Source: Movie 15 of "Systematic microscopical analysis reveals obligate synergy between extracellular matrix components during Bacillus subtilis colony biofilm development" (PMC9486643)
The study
The authors use time-lapse confocal microscopy to follow colony biofilms of B. subtilis NCIB 3610 and extracellular matrix mutants on agar, and measure growth and movement at several stages.

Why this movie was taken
It belongs to the single-cell division experiments. The strain is NCIB 3610 (matrix-intact parent). FtsZ-GFP, made from the native ftsZ locus, marks the division protein that assembles into a Z-ring at the mid-point of dividing cells. Reporter cells were mixed about 1 in 5 with non-fluorescent NCIB 3610, so dark areas may contain unlabelled cells. The strain also expresses mKate2 constitutively; the single greyscale panel is probably the FtsZ-GFP channel, but this is not stated. The field is at the colony periphery, 63x objective, 30 °C, one image every 10 min. The printed clock runs from 12 h 0 min to 15 h 10 min. Scale bar 10 µm.

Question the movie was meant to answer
Where and when does FtsZ signal appear in cells at the biofilm edge, and what is the interval between successive divisions?

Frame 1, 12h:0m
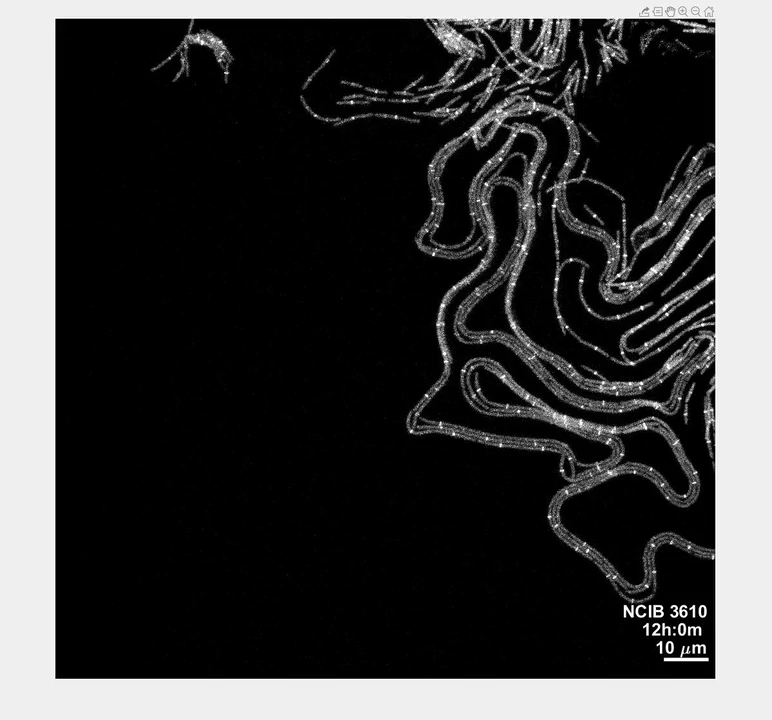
At the edge of this colony, *B. subtilis* is growing as long chains of rods whose daughters stay joined end to end after division. In this species, chaining is known to accompany the switch away from swimming, when the autolysins that cut the wall between sisters are low. Because every cell in a chain elongates, a chain held by its neighbours and the agar must bend. That probably explains the hairpins and the parallel strands folded against one another. Each labelled bundle is probably largely clonal, and the dark gaps between bundles may hold unlabelled siblings or empty agar.

FtsZ-GFP fills the cytoplasm dimly while its subunits are dispersed. It becomes a bright crossbar where they assemble into a Z-ring, the scaffold that directs septal wall synthesis. Such bars cross many strands at intervals, in outer loops and inner folds alike, so division machinery is assembled all along the chains, not just at their tips. Neighbouring cells with and without bars suggest that division is unsynchronised. Toward the top, shorter, less aligned filaments crowd together.

One frame cannot tell a new ring from one about to finish constricting. Following rings in the same cells will give the division interval, to within the 10 min sampling.

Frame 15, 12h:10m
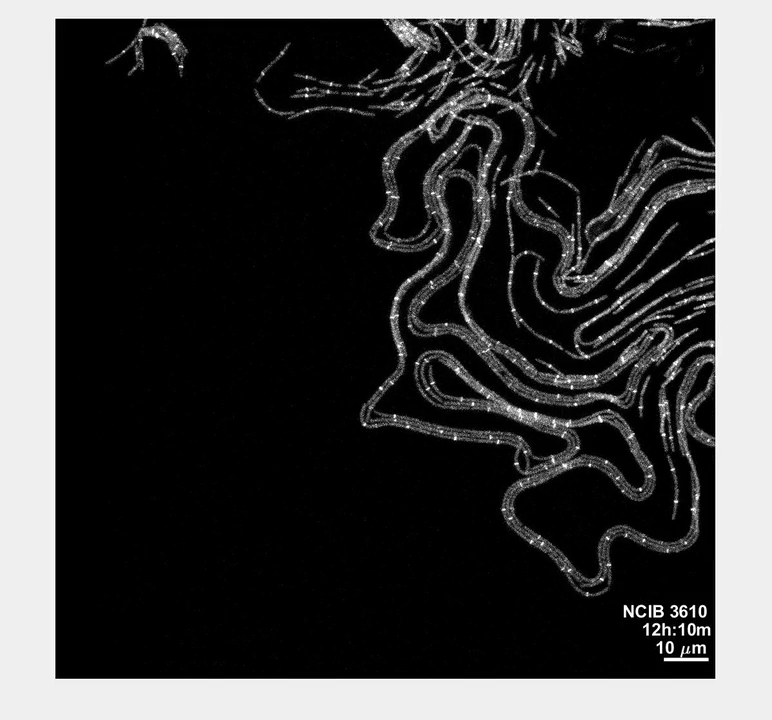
The chains kept nearly the same folded architecture over these 10 min, and many Z-rings stayed assembled. The nested hairpins and parallel strands remain recognisable, and paired bars on the outer loop and bars within the inner bends recur at matching places along the chains. Ring assembly and constriction therefore often outlast one sampling interval, although FtsZ subunits are known from other work to exchange within seconds. A persistent bar is a maintained scaffold, not repeated division. Some bars look brighter or dimmer, but this pair of frames cannot establish which were newly assembled or disassembled.

Cell elongation has probably continued, too slowly over this step to make obvious new folds. The whole field, including the separate cell cluster, shifted almost together by about 10 µm; this is most likely a change of view, so it should not be counted as edge advance. Most chains show no clear breakage, consistent with daughters remaining attached.

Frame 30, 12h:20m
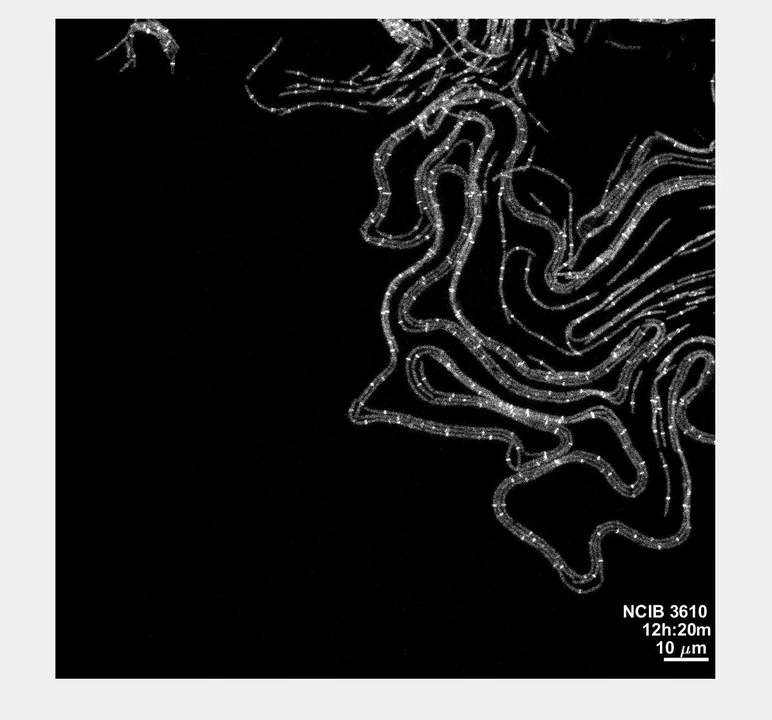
More cells along the folded chains now appear to have gathered FtsZ into mid-cell Z-rings. Bars stand out at additional places in the long descending bundle and where it curves into the lower fold, while the wide bar on the outer loop and those in the tight inner bend persist from 10 min ago. Rings probably appear as individual cells reach division readiness, drawing on dispersed FtsZ rather than needing a burst of synthesis. Slightly better focus could also sharpen existing rings, so the gain is not yet a count of new divisions. Bars remain interspersed with ring-free stretches, still pointing to unsynchronised division.

The chains keep their folds and connections. Most of the roughly 2 µm displacement is shared by the separate cluster and is therefore probably drift, but the outermost bends moved slightly further outward. That small excess would fit cell elongation pushing out bends in chains held elsewhere, though it needs later frames to confirm.

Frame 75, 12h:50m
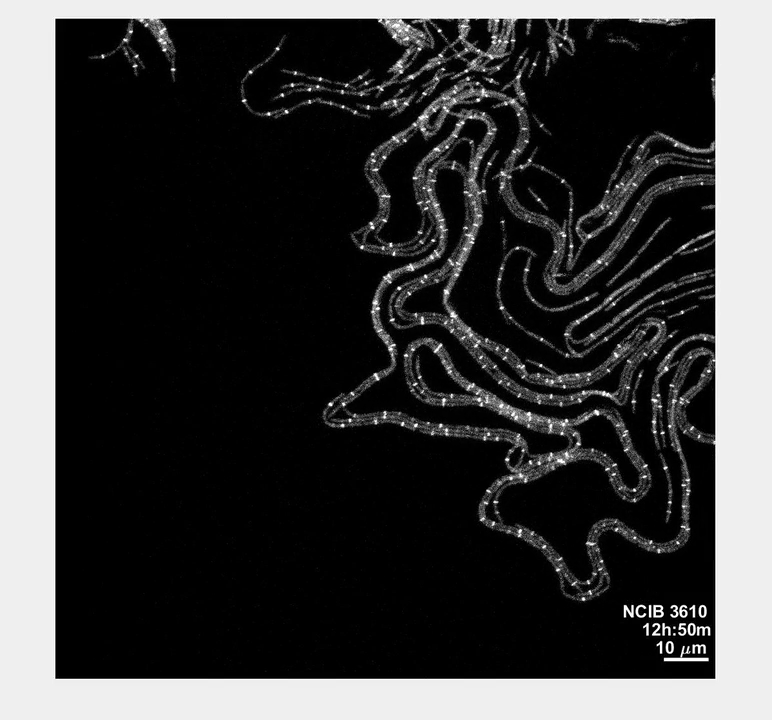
The outermost chains are now buckling outward as their cells elongate, which supports the earlier hint. The sharpest fold advanced about 6 µm into open agar, faster toward the end, while nearby inner bends barely moved, so drift cannot explain it. The limb beneath this fold lengthened by roughly a fifth. Some of that length may have slid in from neighbouring stretches, so it is not a pure growth rate. Two other outer bends moved about 3 µm. Attached daughters cannot move apart, so compression along the chain probably collects at unconfined bends, where the parallel strands are splaying.

Z-rings now cross the outer folds at more places, building up over successive images, so more of these cells have probably committed to division. In the thick inner hairpin, too, rings have become more numerous. Several thin inner chains and the hooked bundle instead dimmed, but only in the last 10 min, and a strand lying across the hook nearly vanished with them; a focus change is therefore likelier than a sudden stop in division. Completed divisions and their interval remain unresolved.

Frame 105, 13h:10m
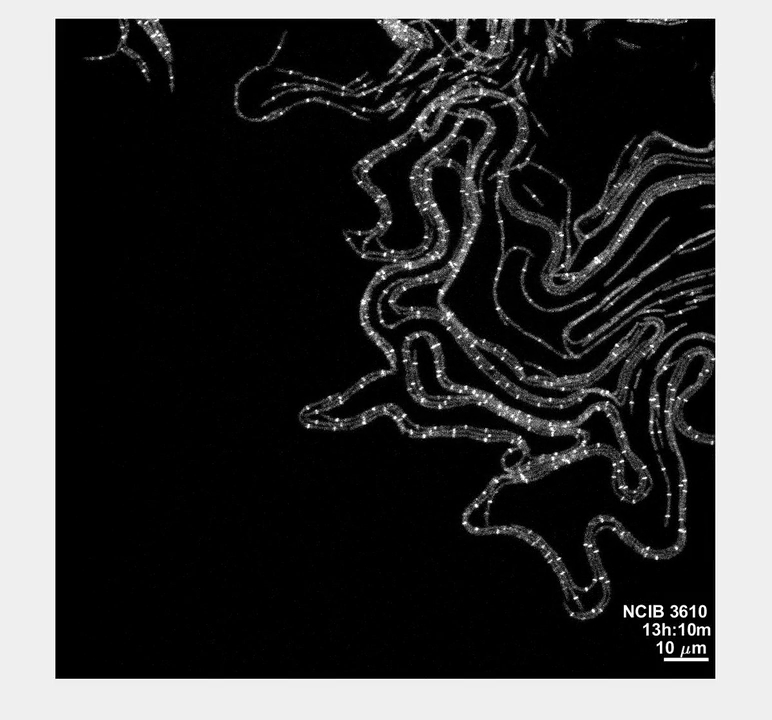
Growing chains at the edge are now lengthening faster than the leading fold can take up, so its lower limb has buckled. A limb that was nearly straight rose into a small arch within 10 min and then a deeper kink, while the tip kept advancing about 2.5 µm per 10 min into open agar. The limb's contour gained about a sixth over 20 min; without sliding, that would mean doubling in nearly an hour and a half. Other outer bends moved about 2–4 µm, and most inner folds hardly moved, though the teardrop-shaped middle loop is narrowing.

One cell generation can now be followed. In the single outermost strand of the lowest bend, a Z-ring present since 12:00 faded by 13:10, while a new ring appeared part of a cell length away at 13:00. The old site has therefore probably septated and a daughter begun its own ring, at least 60 min after the first was seen. A ring can thus mark one site for about an hour; in other work rings linger at new poles after septation (PMC7078482). Inner bundles that dimmed at 12:50 are back with bars where they were at 12:40, so that dimming was focus.

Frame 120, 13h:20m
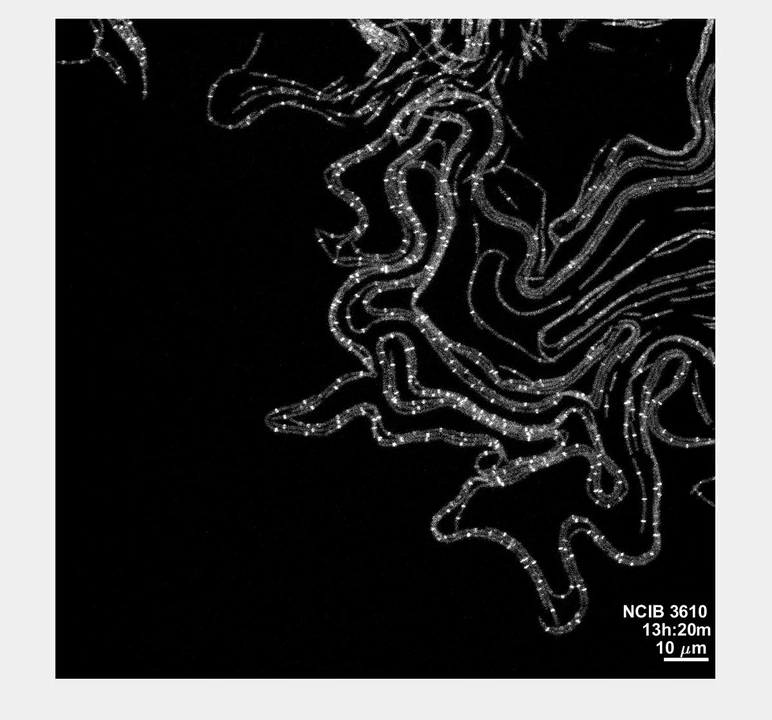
A growing chain at the edge has come apart. In the lowest outer bend the outermost strand, dim at one point 10 min ago, now has a free end beside the still continuous inner strands, and the end has swung away. The new end lies about 3 µm from the Z-ring that formed at 13:00, so the chain probably parted at an older septum, where sister cells are joined, under bending or pulling as neighbouring strands lengthened.

Elsewhere elongation is still taken up by folding. The shallow kink behind the leading fold has tightened into a steep S, with the limb gaining about a tenth. After subtracting a roughly 6 µm shift of the whole field, the leading fold advanced about 2 µm and the lowest bend about 3 µm, while most inner folds barely moved. The two limbs of the middle loop closed from about 4 to 3 µm apart. Its wide bar persists.

In a thin outer chain on the far side of the folds, rings flanking an older, faded one are now clear, a second handover to daughters. The upper inner hairpin keeps its rings. A gap in a thin inner chain coincides with dimming of the hooked bundle, so focus is the likely cause.

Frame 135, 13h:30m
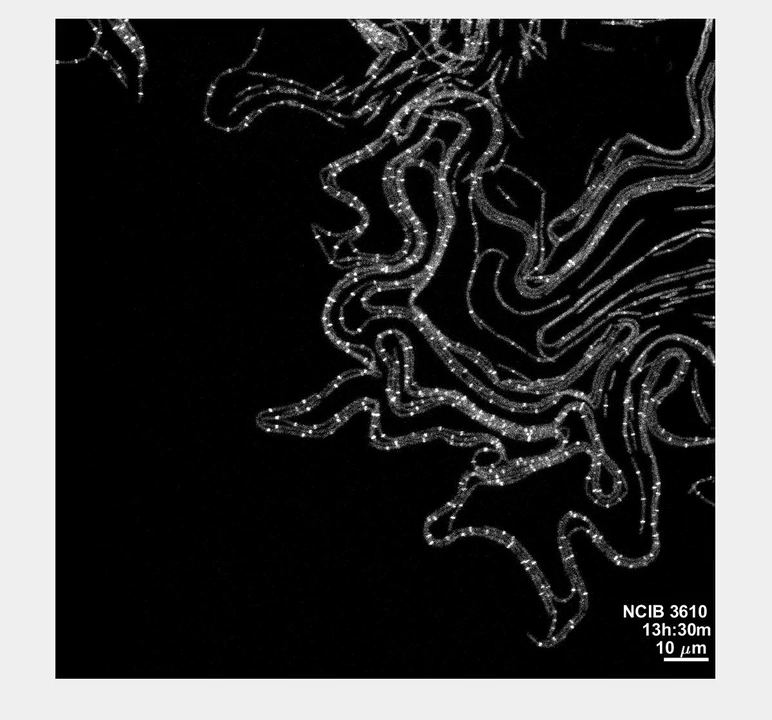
The strand that parted at the edge is now spreading outward as its cells grow. Its free end straightened and swung away from the lowest bend, which moved about 3–4 µm and now tapers to this open end rather than closing as a loop. With one strand no longer tethered on both sides, elongation there can probably go into reach instead of tighter bending.

The leading fold, still closed, advanced about 2 µm, the pace of the last interval. Behind it the S-shaped limb became steeper, so growth there is still partly absorbed by buckling. The middle loop is also being squeezed: its limbs, about 3 µm apart 10 min ago, now nearly meet, so compression reaches at least one fold behind the outermost chains. Its wide bar has begun to resolve into two dots in neighbouring strands, showing that it was two aligned Z-rings. Most folds farther inside held position.

Bars cross the hooked inner bundle again, at the same places as at 13:10, and the thin chain beside it is continuous. Both had only left focus, so this is not new ring assembly.

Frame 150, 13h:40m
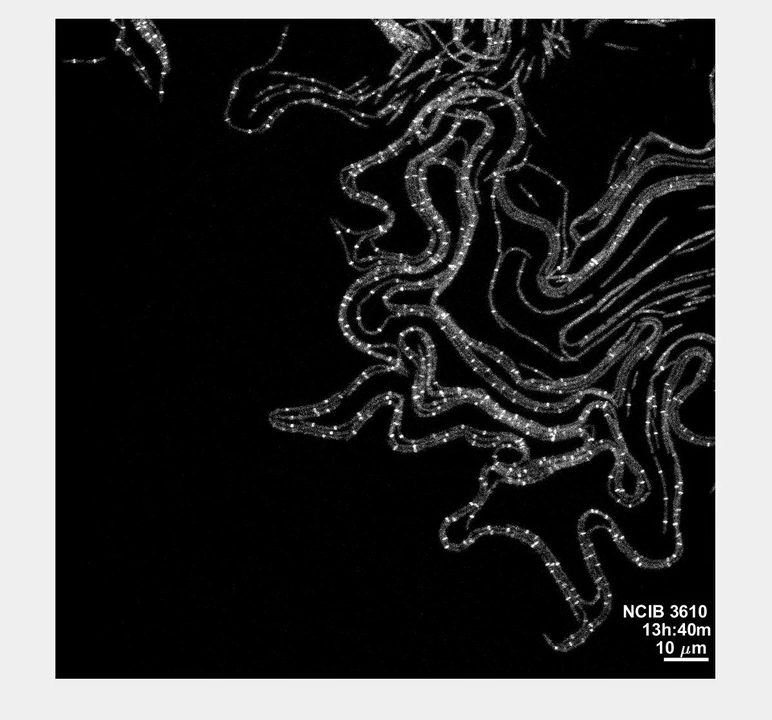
Cells at the edge are still elongating, and their chains spend that length in three ways: moving the free bends outward, deepening the buckle behind them and closing folds further in. Relative to the inner folds, which shifted together by about 5 µm as the view drifted, the leading fold advanced about 2.5 µm and its S-shaped limb deepened. The lowest bend slowed to 1–2 µm, its freed strand end moving at a similar pace. The limbs of the middle loop now touch along part of their length, so it can no longer narrow freely.

The wide bar in the middle loop has largely gone after about 50 min, leaving small dots. Those paired Z-rings have probably finished their work and dispersed. In the thick inner hairpin, by contrast, bars have kept the same sites for about 40–50 min with few additions, so cells there may be slower to complete division. A short isolated filament inside the folds still carries the single central bar it has had since 12:00, consistent with mid-cell placement and with very slow progress. The ring beside the freed end, formed at 13:00, is still bright.

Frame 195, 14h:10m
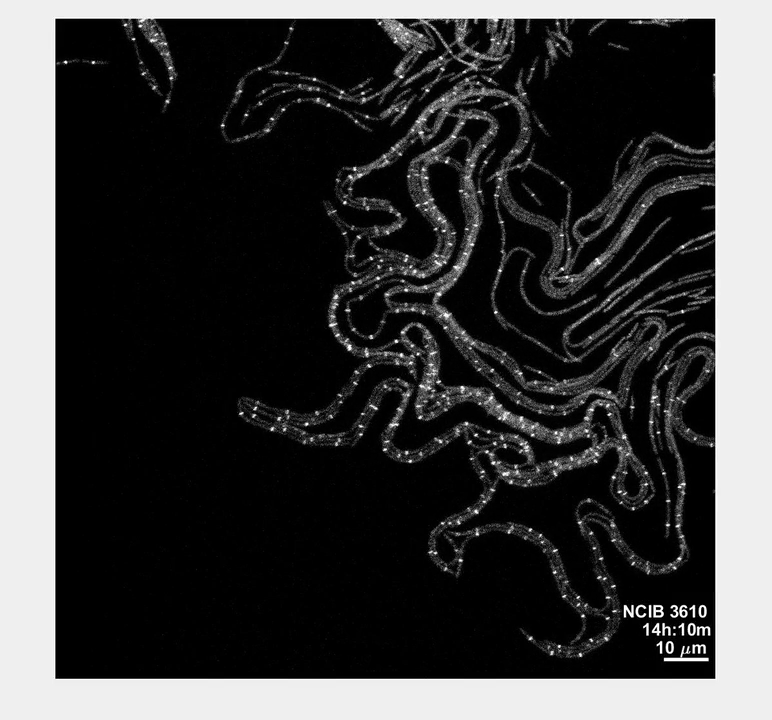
Two successive Z-rings can now be timed in one cell line. In the single strand beside the freed chain end, the ring that appeared at 13:00 faded by 13:50 as new rings formed in both daughters, one about 2.6 µm from the free end. The interval is 50 min, give or take 10. The daughter's ring was then 3.2 µm from the end by 14:10, as the cell elongated.

Growth is clearly uneven. The leading fold and limb gained more than a third in contour over 30 min, a doubling time of a little over an hour, in fair agreement. Its tip advanced 2–3 µm per 10 min while the buckle deepened. Another outer bend sharpened from a rounded loop to a point, its two outer strands meeting at an acute kink, and the freed end swept outward.

Inside, thin chains kept their curves. The short isolated filament has free ends, so it cannot hide growth by buckling, yet it stayed close to 6.7 µm with the same central ring. Confinement alone therefore cannot explain the quiet interior; slow growth must contribute, perhaps from local nutrient depletion. The thin inner chains carry fewer Z-rings than at the start.

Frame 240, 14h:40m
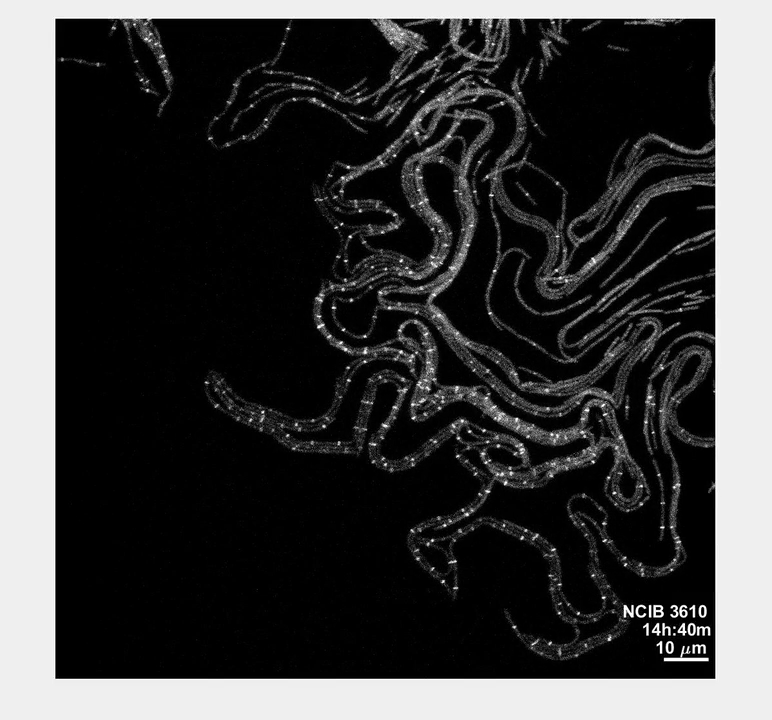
Chains at the edge keep growing, but no longer all at the same rate. The leading fold's contour gained about a quarter over 30 min, less than in the previous interval, while its tip still advanced about 2.5–3 µm per 10 min and curled upward. Its buckle tightened to a near right angle, and growth behind it pushed that corner back toward the colony. Another outer bend drew out into a spear about 5 µm longer, and the free chain end swept a similar distance. In the terminal cell of that chain the Z-ring moved from about 3 to nearly 5 µm from the free end, so this cell is elongating quickly; its length is measured from its own pole, so sliding cannot explain it.

The thin outer chain followed since 12:10 gives another interval. Rings clear at 13:20 faded as new ones flanked them at 14:20–14:30, 60–70 min later.

Inside, the thin chains kept their curves and the short filament did not measurably lengthen. The thick inner hairpin still has rings at many of the sites they held an hour earlier, with no new generation between them, but they are dimming. These cells have probably stalled before or just after septation.

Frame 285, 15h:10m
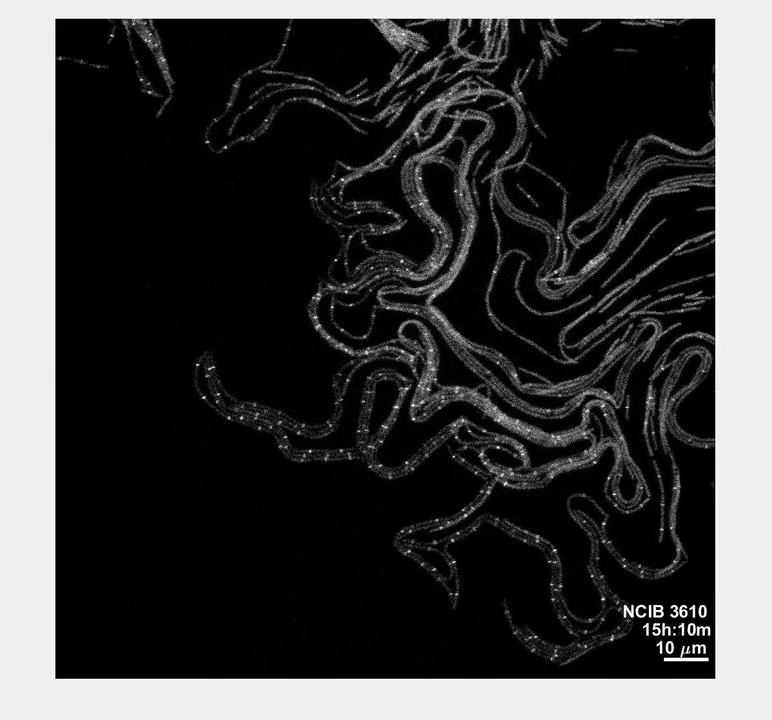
Outward expansion of the edge chains has slowed, and so has their elongation. The leading tip advanced about 2 µm in each of the first two steps and 1 µm in the last. Its lower strands developed a fresh step, and the old buckle's corner met the neighbouring limb, which may now resist it. The leading limb gained only about 15% in contour, against a quarter in the previous 30 min. The spear and free chain end moved about 2 µm. Division continues, however: in the terminal cell beside the free end a faint new Z-ring appeared at 14:50 as the 13:50 ring faded, 60 min after it, with the old ring's distance from the end having doubled in that time.

Z-rings faded progressively in the thick inner hairpin, leaving diffuse FtsZ-GFP of unchanged brightness in strands that can still be told apart. Rings therefore probably disassembled without loss of the protein; the last image is slightly softer, but the decline began before it. Outer chains kept a similar density of rings, though dimmer. The thin inner chains and short filament did not visibly change.

Edge cells thus form successive rings about 50–70 min apart, while cells inside have nearly stopped.

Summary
At this colony edge, *B. subtilis* rods elongate and mostly stay joined, so growth lengthens chains that must bend. At 12:00 the chains were already folded into parallel strands, with Z-rings in outer and inner folds. Rings became more numerous by 12:50–13:20 in outer chains and in the thick inner bundles near them. Unconfined bends pushed into open agar: the leading fold advanced 2–3 µm per 10 min for much of the movie and its lower limb buckled from 13:00, while the middle loop behind it was squeezed shut by 13:40. At 13:20 the outermost strand of the lowest bend had come apart, and its free end then swept outward. The leading limb gained more than a third in contour between 13:40 and 14:10, then about a quarter, then about 15% per 30 min; its tip slowed to about 1 µm per 10 min by 15:10. Inner thin chains kept their shapes, and a short filament with free ends stayed near 6.4–7 µm with one central ring throughout, so slow growth as well as confinement holds the interior still. The thick inner hairpin kept rings at fixed sites for over an hour and lost most of them by 15:10; outer chains kept theirs.

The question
Largely answered for a few edge cells. FtsZ is diffuse throughout the labelled chains and gathers into bars at intervals along them. Bars are widespread at 12:00, most numerous in the thick inner bundles around 12:50–13:40, and maintained at similar density in outer chains to the end. Neighbouring cells differ, so division looks unsynchronised. Where a chain is a single strand, rings can be followed through generations. Beside the freed end, rings appeared at 13:00, 13:50 and 14:50; an earlier ring there was already present at 12:00. In a thin outer chain they appeared at about 12:10, 13:10–13:20 and 14:20–14:30. Successive rings are thus about 50–70 min apart, each time known to about 10 min, in two cell lines. The interval between ring appearances should approximate the division interval, as it does in microfluidic channels, where rings also linger at new poles after septation (PMC7078482); constriction itself is not resolved here. Cells inside take much longer, and no interval could be measured there.

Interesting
The thick inner hairpin held its rings in place for over an hour, without a new generation, before they faded into diffuse FtsZ-GFP. Division may stall and rings then disassemble while the protein remains, perhaps through starvation. Fairly sure of the pattern, since diffuse signal and strand outlines stayed clear; unsure of the cause, and light stress is an alternative. Fresh nutrient, and a field imaged only at the end, would separate these.

A sharply bent chain parted and its end spread. Fairly sure of the break, because the gap appeared beside in-focus strands and the end kept moving; that it parted at an old septum is a guess. Van Gogh bundles were reported hardly ever to break when folded (PMC4403855), whereas faster-growing chains can twist and break (PMC6533293). A wall dye and autolysin mutants would test this.

The leading fold kept buckling as its advance slowed. Friction with the agar is known to localise buckling in chaining *B. subtilis* (PMC6533293), but here contour growth slowed too, so drag need not be the main cause of the slower tip. Varying agar stiffness and comparing matrix mutants, with contour, ring interval and tip speed measured together, would separate drag from slower growth.

